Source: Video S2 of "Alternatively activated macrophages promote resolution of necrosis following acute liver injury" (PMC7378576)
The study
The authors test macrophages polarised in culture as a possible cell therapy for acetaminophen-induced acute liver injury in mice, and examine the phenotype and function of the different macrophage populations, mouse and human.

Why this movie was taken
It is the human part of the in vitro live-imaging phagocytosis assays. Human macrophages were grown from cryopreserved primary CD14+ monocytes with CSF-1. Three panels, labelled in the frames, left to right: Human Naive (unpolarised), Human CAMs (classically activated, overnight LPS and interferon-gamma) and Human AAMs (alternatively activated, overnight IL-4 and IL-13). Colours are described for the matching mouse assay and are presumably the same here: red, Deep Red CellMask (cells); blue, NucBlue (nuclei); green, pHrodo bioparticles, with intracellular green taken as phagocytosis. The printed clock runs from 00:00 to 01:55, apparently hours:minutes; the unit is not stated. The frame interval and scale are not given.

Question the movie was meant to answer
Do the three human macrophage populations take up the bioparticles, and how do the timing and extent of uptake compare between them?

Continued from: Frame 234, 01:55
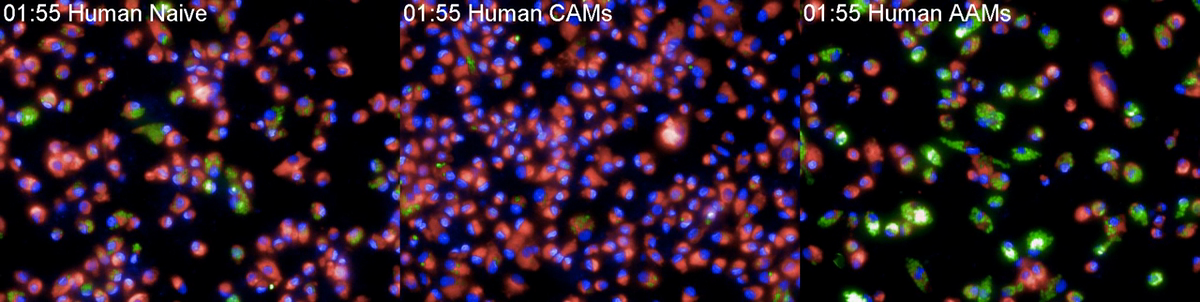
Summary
Macrophages bind particles, wrap them in actin-driven membrane and acidify the resulting phagosomes. pHrodo brightens in acid, so it reports the end of this sequence and misses binding and early engulfment. Until 00:25 no population showed clear intracellular signal, although some cells reshaped or moved locally and CellMask brightened in all three. An AAM at the field's edge then turned first (faint at 00:30, clear by 00:35), and other AAMs and a tapered naive cell followed by 00:45 while largely holding their places, which fits acidification of cargo already taken up. By 01:00 about 27% of AAMs were clearly positive, against 4% of naive cells and 3% of CAMs; by 01:55 the shares were about 76%, 34% and 10%. AAMs also became far brighter, the first nearing display saturation at 01:15, and were still loading at the end. Most CAMs stayed negative, but a few held unmistakable internal puncta. The final signal probably combines continued uptake with progressive acidification of earlier cargo.

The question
The movie answers this largely. All three populations take up and acidify some particles. AAMs start first by a few minutes, recruit more cells and become brighter; naive cells are intermediate and CAMs lowest. About 5% of cells were positive by roughly 00:45 in AAMs, 01:05 in naive cells and 01:25 in CAMs. The 00:25 frame shows the lag, 01:00 the divergence and 01:55 the final order. The companion mouse movie has the same order, with earlier and stronger signal in every population. CAMs are about twice as dense as the others, but at matched local crowding the order persists (11%, 37% and 74% positive), so crowding alone is an unlikely explanation. Particle dose per well, reduced capture and slower acidification could still each contribute. In other work, interferon-gamma delays phagosome maturation (PMC9713710) and IL-4-type macrophages acidify phagosomes more than classically activated ones (PMC10456865). The percentages depend on a brightness cut-off applied to a display overlay; one field per condition, no visible replicates and saturation prevent true uptake rates or fold differences.

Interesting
1. Some large, apparently multinucleated macrophages stay almost free of pHrodo for the whole movie while brightening in CellMask: the AAM with three nuclei that changes from round to elongated, the large CAM and a large naive body. Yet the large AAM that becomes brightest also appears to hold two nuclei, so multinucleation alone does not block eating. In other work, human foreign-body giant cells phagocytose more for their size than mononuclear cells (PMC9986822). Confidence is low, with few examples and possible overlap of cells. Confocal imaging with membrane and nuclear labels, scoring uptake by nuclear number, would test it.

2. AAMs differ sharply: brightly loaded cells sit near negative ones at 01:55, and local crowding does not predict which is which. This probably reflects uneven receptor expression, polarisation or particle encounter. I am confident of the heterogeneity, but not its cause. Sorting positive and negative cells, then comparing CD206, scavenger receptors and response to a second meal, could separate these.

3. AAMs lose CellMask as they load. Cells that later became positive were as bright in CellMask as those that stayed negative before uptake, then fell by about a quarter within 40 minutes of turning positive while negative neighbours kept brightening; loaded naive cells show a weaker version. So dye-poor cells are not simply better eaters. Cargo may displace stained cytoplasm, membrane dye may be consumed or quenched in phagosomes, or cells may flatten; overlay scaling could alter the size of the drop. Confidence is moderate to high for the order, low for the cause. Imaging unscaled channels with cell thickness, with and without cytochalasin D, would test it.

